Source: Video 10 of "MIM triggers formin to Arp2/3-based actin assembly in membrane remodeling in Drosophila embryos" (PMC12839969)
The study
The authors deplete or overexpress Drosophila MIM (DMIM), and alter Rac1 and the formin Dia, in syncytial embryos, where nuclei divide near the surface without full cell boundaries. They examine actin, the plasma membrane and endocytosis through nuclear cycle 12.

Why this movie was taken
To look at DMIM when Rac1 is disturbed. A living embryo expresses DMIM-mCherry (gray, full-length DMIM with a red fluorescent tag) together with dominant-negative Rac1 (Rac1DN, T17N), both driven by maternal Gal4. The caption also mentions DMIM-mCherry alone, but only one embryo is shown and no genotype is printed; it is probably the Rac1DN; DMIM-mCherry one. Laser scanning confocal. The large panel is a grazing (surface) view; the strips above and to the right appear to be sagittal (depth) views of the same embryo. Nuclear cycle 12, from interphase to metaphase. Clock 00:00 to 11:24 (min:sec), 19 frames, so about 38 s apart if evenly spaced. Scale bar 5 µm.

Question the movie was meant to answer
Where is DMIM-mCherry during the nuclear cycle when Rac1 activity is blocked?

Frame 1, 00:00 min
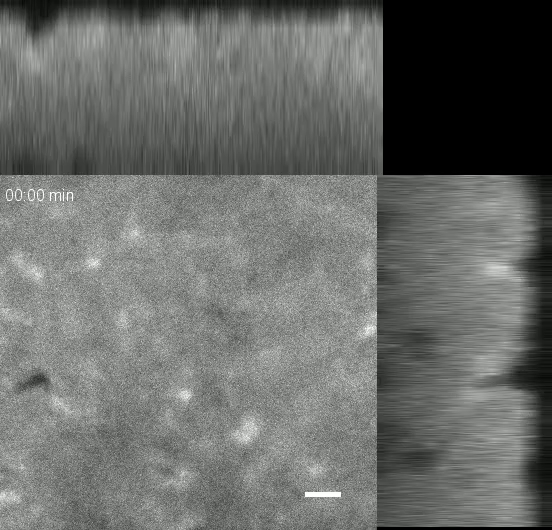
The embryo is a syncytium at the start of nuclear cycle 12: its nuclei share one cytoplasm beneath a single plasma membrane. In normal embryos, each nucleus and its centrosomes organise an actin-rich cap in interphase. As mitosis approaches, caps expand and meet, and the membrane between them folds inward as temporary furrows that keep neighbouring spindles apart. Arp2/3 builds the expanding caps (PMC8410080), while Dia supports actin at the furrows. DMIM's I-BAR domain is expected to bind phosphoinositide-rich membrane and favour outward-bulging curvature, linking membrane shape to actin and endocytosis. Rac1DN probably ties up the exchange factors that activate Rac1, weakening the SCAR–Arp2/3 pathway. The test is whether DMIM still reaches the cortex and follows the cycle.

At this moment no rounded zone under the surface excludes DMIM-mCherry as a closed nucleus would, so the previous mitosis is probably only just ending. DMIM is mostly spread through the peripheral cytoplasm, giving a hazy signal that fades with depth, partly because deep light is lost. It concentrates only in scattered patches a few micrometres or less across, with no ordered caps or furrow network. The embryo surface already dips in places, at one point by about 4 µm, and DMIM is enriched next to some of these dips. They may be leftover or irregular membrane folds; without a membrane marker, I can't tell folds from DMIM-rich aggregates. Dim zones much deeper are probably yolk.

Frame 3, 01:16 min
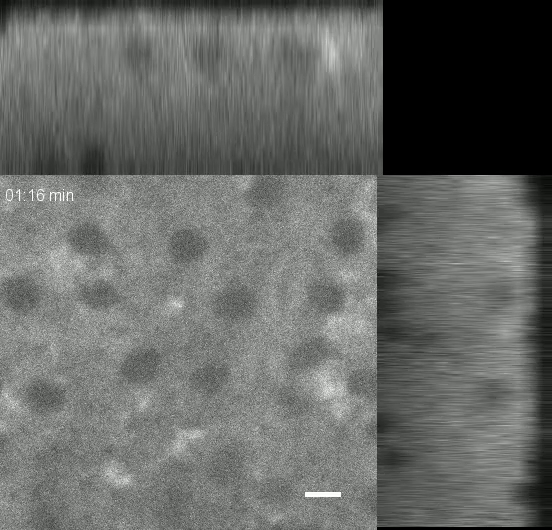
The nuclei have probably just re-formed after the previous mitosis, placing the embryo in early cycle 12 interphase. A dozen or more slightly oval zones, each just under 5 µm wide, now exclude DMIM-mCherry, as expected once closed nuclear envelopes keep out a cytoplasmic protein. They appear abruptly, after 00:38. The depth views also gain rounded gaps just under the surface, which favours envelope reassembly over a simple focus shift, though nuclei rising toward the cortex or drift could contribute. The dark zones much deeper remain below these nuclei, as expected for yolk.

DMIM has not gathered into a cap over each nucleus. Its irregular patches lie between nuclei and travel together: since 00:00 the field has shifted about 5 µm in one direction, and some patches 8–9 µm, changing shape on the way. In other work, nuclei and cortex flow collectively toward the poles after anaphase begins (PMC8641897), so this may be the end of that movement, although drift of the whole embryo could add to it. One patch reaches several micrometres inward. Travelling patches that keep their identity suggest membrane folds or DMIM-rich assemblies carried by the cortex. The surface notches look shallower in the depth views, but the same movement carries them through the section, so flattening is uncertain.

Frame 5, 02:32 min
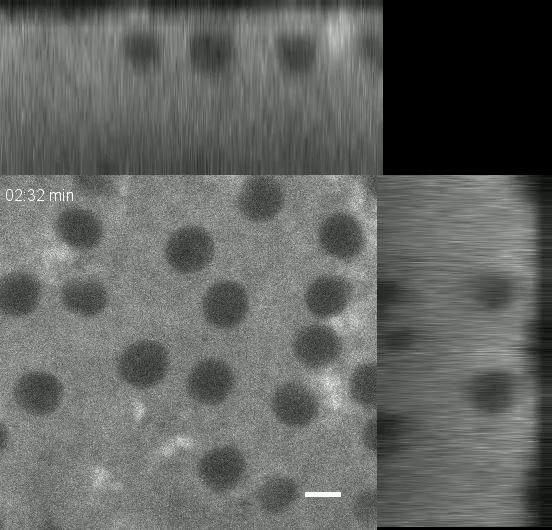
The nuclei are growing quickly in early interphase. Across the field they widen from just under 5 to about 6 µm, which would nearly double their volume if they are near spherical. Many pass from slightly oval to rounder outlines. This probably reflects import through new nuclear pores, with the envelope expanding as chromatin decondenses. DMIM-mCherry is not accumulating inside, and swelling may dilute any protein trapped at envelope closure, so exclusion becomes sharper: the nuclear signal drops from about three quarters to about half that of the cytoplasm. The gaps also widen and darken in the depth views, which argues against a focus shift alone. The earlier sideways movement of the cortex has almost stopped. Spacing between nuclei stays uneven, with a nucleus-poor region; one embryo cannot tie that to Rac1DN.

DMIM still forms no cap over each nucleus. One small cluster vanishes by 01:54, but most larger patches persist with slow drift and some fading. Many last at least a minute, consistent with persistent membrane folds or DMIM-rich assemblies.

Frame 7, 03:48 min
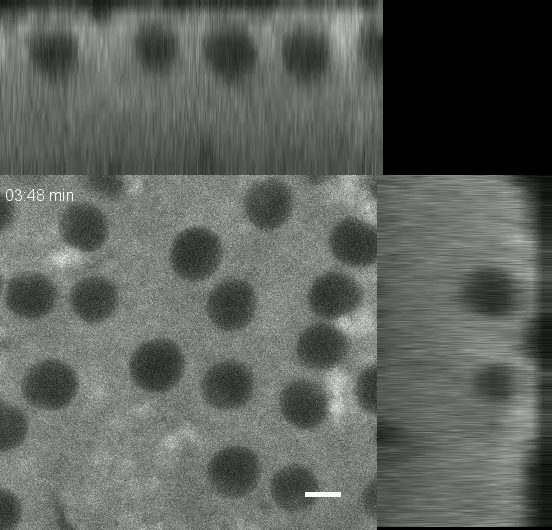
The nuclei are still growing through interphase, but more slowly. Most widen from about 6 to 6.5 µm, roughly a 30% gain in volume if spherical, against a near doubling in the previous interval. Continued import probably drives this, and DMIM-mCherry stays outside. The depth views confirm larger gaps, although some nuclei also sharpen as they move into the imaged plane.

The nuclei now move back, opposite to the flow of the first minute. Those on the nucleus-poor side travel about 2 µm while those opposite move about half as far, and others enter behind them. This uneven movement suggests flow of the peripheral cytoplasm as well as any whole-embryo drift. In other work, the nuclear array moves toward the poles after mitosis and then partly returns (PMC8641897), which fits this reversal. A surface dip travels the same way, so cortex and cytoplasm may move together.

DMIM patches in the sparse region fade and break up, while those wedged beside nuclei persist, including one reaching from the surface to nuclear depth. The depth views show a slightly brighter rim beneath parts of the surface, perhaps early cortical recruitment, but no distinct caps or furrow network.

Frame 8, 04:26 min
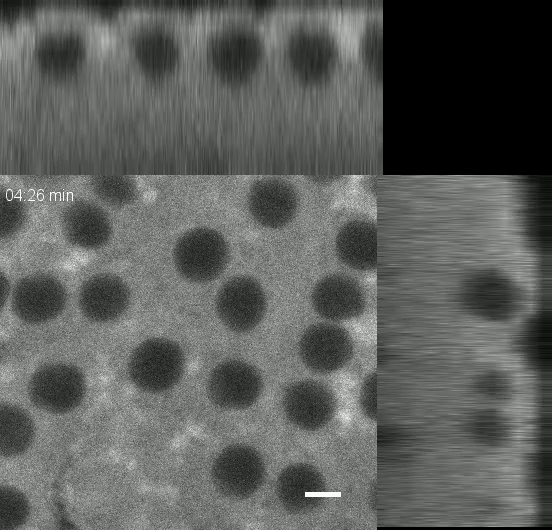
The nuclei remain in interphase and are still swelling, by about 10% in volume over this step, so import has slowed since the first minutes but has not stopped. Neighbouring nuclei move very differently: one central nucleus hardly shifts while those around it travel about 1 µm or more, and one becomes oval. Whole-embryo drift alone can't explain that; local cytoplasmic flow or cytoskeletal pulling probably contributes. In one depth view, one nuclear profile shrinks and another appears next to it because this drift carries nuclei through the section, not because a nucleus has divided.

The surface now dips more deeply beside one nucleus, to nearly 3 µm, leaving it under a dome with a DMIM-mCherry-enriched rim. This strengthens the case for cortical DMIM, though the rim is broad and not confined to nuclei. In the sparse region, a curved DMIM-free band lengthens, perhaps an uneven surface infolding. DMIM clusters between nuclei shift and partly break up, with no regular furrow network.

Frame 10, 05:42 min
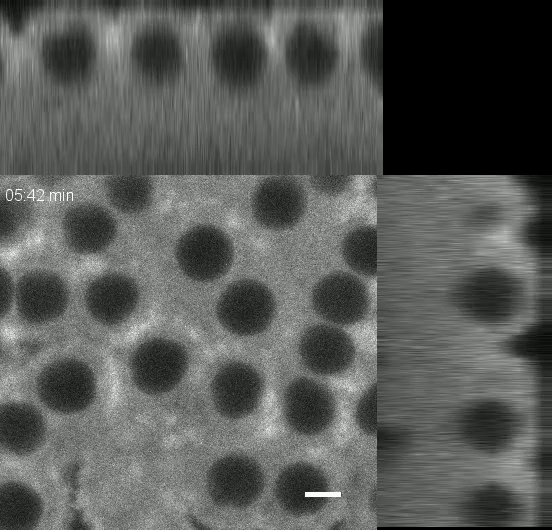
The cortex is beginning to divide the space between some nuclei, and DMIM-mCherry is gathering along these new borders. Beside one central nucleus, scattered spots become streaks by 05:04, then longer bands by 05:42: a straight one on one side and an arc on another. In the depth views, DMIM-rich columns run from the surface down between nuclei. The domed nucleus now has clefts on both sides, one narrower and deeper than before, at more than 4 µm, the other newly obvious.

This looks like caps spreading until their margins fold inward, perhaps with DMIM binding the curved membrane. It strengthens the membrane-fold reading of the patches, although without a membrane marker, protein clusters squeezed between domes remain possible. Rac1DN therefore doesn't prevent DMIM's cortical enrichment here, but the borders are incomplete: many nuclei lack them, and DMIM-free clefts in the sparse region bound an area with no nucleus visible in this plane. In DMIM-mCherry embryos from the same study without Rac1DN (Videos 3 and 4), DMIM outlines most nuclear domes well before nuclei fill, so the patchiness here is probably abnormal.

Nuclei gain about another fifth in volume and still exclude DMIM, so their envelopes probably remain closed.

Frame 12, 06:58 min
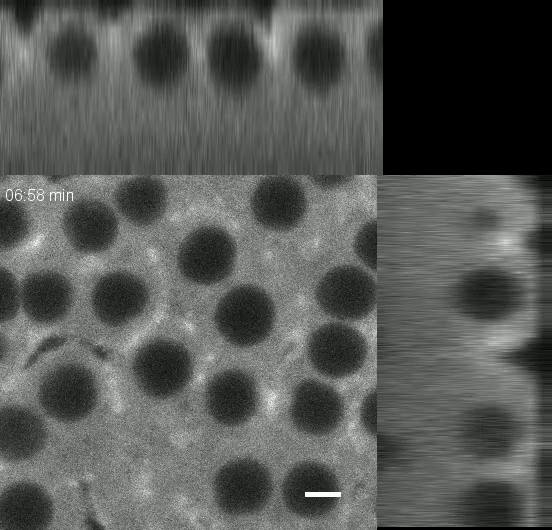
The cortex is folding inward around individual nuclear domes, and the folds are now reaching nuclear depth in a few places. Around one nucleus, a faint DMIM-free arc at 06:20 opens by 06:58 into a clear crescent following the nuclear outline a few micrometres away. It is probably the space outside the membrane entering this plane as the cap margin bends down. The depth views show additional surface notches, with DMIM-mCherry columns beneath or beside their tips. That supports DMIM enrichment at fold bases, although protein squeezed between domes remains possible.

DMIM borders don't mature uniformly: one band brightens at 06:20 and then shortens to a compact patch, while faint new arcs skirt other nuclei. The area of bright DMIM peaks at 06:20 and has begun to fall by 06:58. In the sparse region, some clefts shorten or leave the plane, partly with drift. With Rac1DN, DMIM thus reaches local borders, but no continuous furrow network has formed.

Nuclei enlarge only slightly, to about 7.5 µm, and nearly all still exclude DMIM as sharply as before. One at the edge of the nucleus-poor side has become slightly brighter through its depth, which may be the first leak of its envelope.

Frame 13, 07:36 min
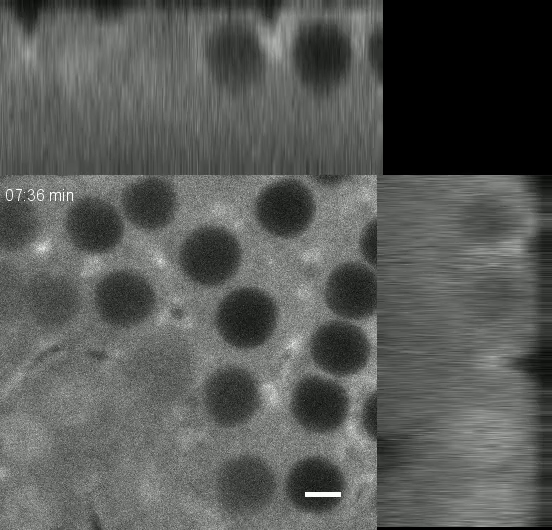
The embryo is entering mitosis as a wave, with nuclear envelopes becoming permeable from one side of the field to the other. Behind the front, nuclei that excluded DMIM-mCherry at 06:58 have filled within 38 s; those along the front are partly filled, and those ahead still exclude it. The gaps disappear in the depth views too, so loss of focus is unlikely. In other work, Cdk1 waves synchronise these divisions and open nuclear pores, while much of the envelope persists around the spindle. Rac1DN has not prevented this transition here.

The earliest nuclei to fill now look slightly brighter than their surroundings, perhaps because DMIM enters the spindle region or because yolk and organelles are excluded from it.

The crescent-shaped cleft narrows to thin slits, one continuing into a DMIM-lined streak, while a nearby DMIM band gives way to a small DMIM-free spot flanked by clusters, probably a fold tip. Several borders behind the front fade, and the furrows remain incomplete.

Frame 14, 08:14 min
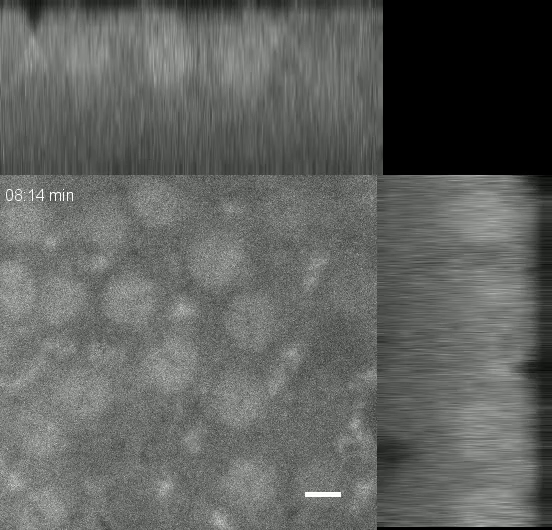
The mitotic wave has now swept the whole field: every nucleus that still excluded DMIM-mCherry has largely filled within 38 s, so all the envelopes have become permeable. The surrounding cytoplasm dims by about a tenth in the same step, as expected if soluble DMIM moves from it into the nuclear spaces. DMIM now goes beyond equalising, since most former nuclear regions are brighter than the surrounding cytoplasm, by up to about a quarter to a third, in the depth views too. The last nuclei to fill roughly match their surroundings, and one is still a little dimmer, so enrichment seems to follow filling, in the same order as the wave. This strengthens the earlier hint of spindle-region enrichment. The likeliest cause is that yolk and organelles stay outside the remaining envelope, leaving more room for soluble protein; tubulin concentrates about 1.6-fold in this way in fly embryos, and inert GFP does so in worm oocytes (PMC11222656). Binding to spindle components is possible. No spindle or chromosome marker is present to separate these.

At the cortex, DMIM remains in isolated clusters and short streaks between nuclei. One streak lengthens to several micrometres, and a small DMIM-free spot is replaced by a cluster, probably as a fold closes or shifts. Two surface notches persist while another flattens or leaves the section. DMIM outlines no furrow network, but it normally leaves the furrows around now, so its absence no longer reports whether furrows exist.

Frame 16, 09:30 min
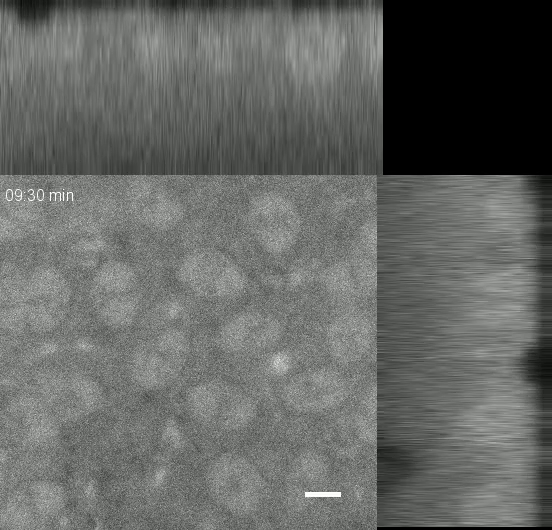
The mitotic figures are probably assembling spindles and aligning chromosomes. At 08:14 most former nuclear regions were rounded; by 08:52 many are oval, and by 09:30 several measure about 9 by 6.5 µm, pointing in different directions. Some show two DMIM-mCherry-enriched lobes separated by a dimmer band across the long axis, as expected if condensed chromosomes at the metaphase plate exclude DMIM between two half-spindles. This supports spindle-region enrichment, though without tubulin or chromosome markers I can't confirm metaphase. Regions on the late side of the wave now stand out too, consistent with delayed enrichment, though some may also have moved into the plane.

At the cortex, DMIM is leaving its borders rather than joining them up. The longest streak contracts by 08:52 and becomes a bright, compact focus about 2–3 µm across; another compacts, then fades. This need not be a Rac1DN effect: in a DMIM-mCherry embryo from the same study with a membrane marker (Video 3), DMIM turns cytosolic at metaphase while the furrows stay. Surface notches become broader without clearly deepening, at 2–3 µm. Normal metaphase furrows are 6–9 µm deep (PMC4359736), but closed furrows would be hard to see with DMIM alone, so this embryo may have shallow furrows, or furrows that have simply lost DMIM.

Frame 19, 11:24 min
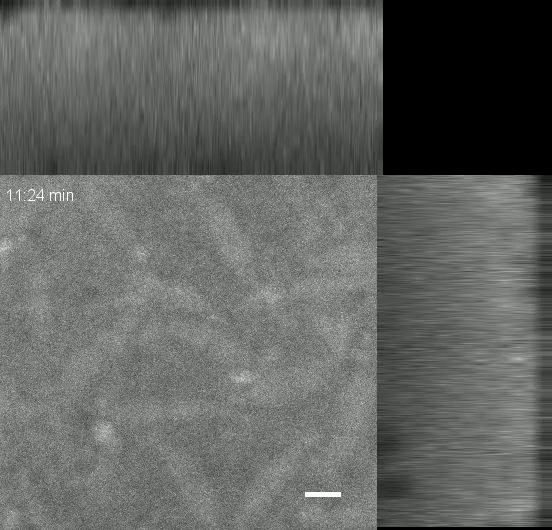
The mitotic figures are probably passing from metaphase into anaphase and telophase, so this embryo seems to go beyond the metaphase endpoint in the description. The DMIM-mCherry ovals still show dim central bands at 10:08. By 10:46 many have lost them and become tapered, about 10–13 µm long and 4–5 µm wide, while some neighbours still lag. By 11:24 they are faint bands roughly 12–15 µm long and 3 µm wide. That fits chromosomes leaving the spindle middle as sliding midzone microtubules lengthen it, and it supports my metaphase reading. DMIM loses contrast as the spindle narrows, as expected if its organelle-poor space shrinks, though DMIM could also be leaving. Some bands are bent and several ends converge, so neighbouring spindles may be meeting without an effective barrier between them, though overlap in depth is possible.

The whole field also shifts by several micrometres, toward the side where the mitotic wave began. Nuclei normally flow toward the earlier-dividing poles after anaphase starts (PMC8641897), so this is probably the same movement, with some drift. Two DMIM foci ride along by about 5 and 10 µm since 09:30, ending about 3 µm farther apart, so uneven flow explains their separation at least as well as pushing by spindles.

The surface notches flatten by 11:24; normal furrows also regress at this stage (PMC4359736), so this need not reflect Rac1DN. DMIM never outlines the spindles, as expected once it has left the cortex.

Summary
Nuclei in this syncytial embryo share one cytoplasm, and each normally organises an actin-rich cap whose margins fold into temporary furrows between spindles. DMIM-mCherry starts diffuse, with scattered patches carried along by a flow of the cortex (00:00–01:16). By 01:16 nuclei exclude it, probably because their envelopes have just closed. They swell from just under 5 to 6.5 µm by 03:48 and, more slowly, to about 7.5 µm by 06:58, probably through import. At 05:04–06:58 the surface domes over some nuclei, and DMIM gathers in short bands and columns between them, probably where membrane folds inward. A mitotic wave permeabilises the envelopes: nuclei on one side fill with DMIM by 07:36, and all have largely filled by 08:14. DMIM then becomes brighter in the former nuclear regions, which turn into two-lobed ovals (09:30), probably metaphase spindles. These become long, thin bands by 11:24, suggesting anaphase to telophase, while the whole field shifts toward the side that entered mitosis first. Meanwhile DMIM's borders shrink to foci and the surface flattens. The nuclear cycle therefore proceeds, but DMIM's cortical borders stay patchy and short-lived.

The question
Mostly answered for location, not for cause. In this probable Rac1DN embryo, DMIM-mCherry is mainly cytoplasmic, excluded from interphase nuclei (01:16–06:58) and enriched in the spindle region after envelope permeabilisation (08:14–09:30). A smaller pool forms clusters and short bands between nuclei and beside surface notches, most extensive at 05:42–06:20, with isolated streaks at 08:14. It never forms distinct caps or a continuous outline around nuclei. In DMIM-mCherry embryos without Rac1DN in the same study (Videos 3 and 4), DMIM outlines most nuclear domes in interphase and prophase, then becomes cytosolic at metaphase. The patchy interphase and prophase pattern is thus the likely effect of blocking Rac1; loss from the cortex in mitosis is normal. Single embryos, different focus and expression, no printed genotype and no membrane, actin or Rac1 activity marker limit this.

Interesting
1. DMIM enters nuclei as a wave and then exceeds the surrounding level (07:36–09:30). The enrichment is clear, but its cause is not. Organelle exclusion by the spindle envelope is likelier than membrane binding: a DMIM fragment lacking the I-BAR domain also brightens there (Video 5), as do tubulin in fly embryos and inert GFP in worm oocytes (PMC11222656). Compare free mCherry, with tubulin and envelope markers, and measure DMIM recovery after bleaching.

2. Borders are most developed before envelope permeabilisation (05:42–06:20) but stay incomplete, then contract to foci by 09:30. The contraction cannot be read as furrow collapse, because in Video 3 the membrane furrows persist after DMIM leaves them. Rac1-dependent actin may be needed to spread DMIM over whole cap margins. I am moderately sure of the incompleteness, unsure of the cause. Image membrane and actin with DMIM in control and Rac1DN embryos; a dye outside the membrane would separate folds from aggregates.

3. The cortex flows one way after the previous mitosis (00:00–01:16), returns (03:10–04:26) and flows the first way again from about 09:30, resembling the to-and-fro nuclear movement of normal embryos (PMC8641897). That flow may therefore not need full Rac1 activity, although embryo drift is not excluded. Uneven spacing and converging late spindles (11:24) could instead reflect weak barriers, or earlier nuclear loss. The spacing is clear; the cause is a guess. Track nuclei, centrosomes and spindles from cycle 10 in several embryos.

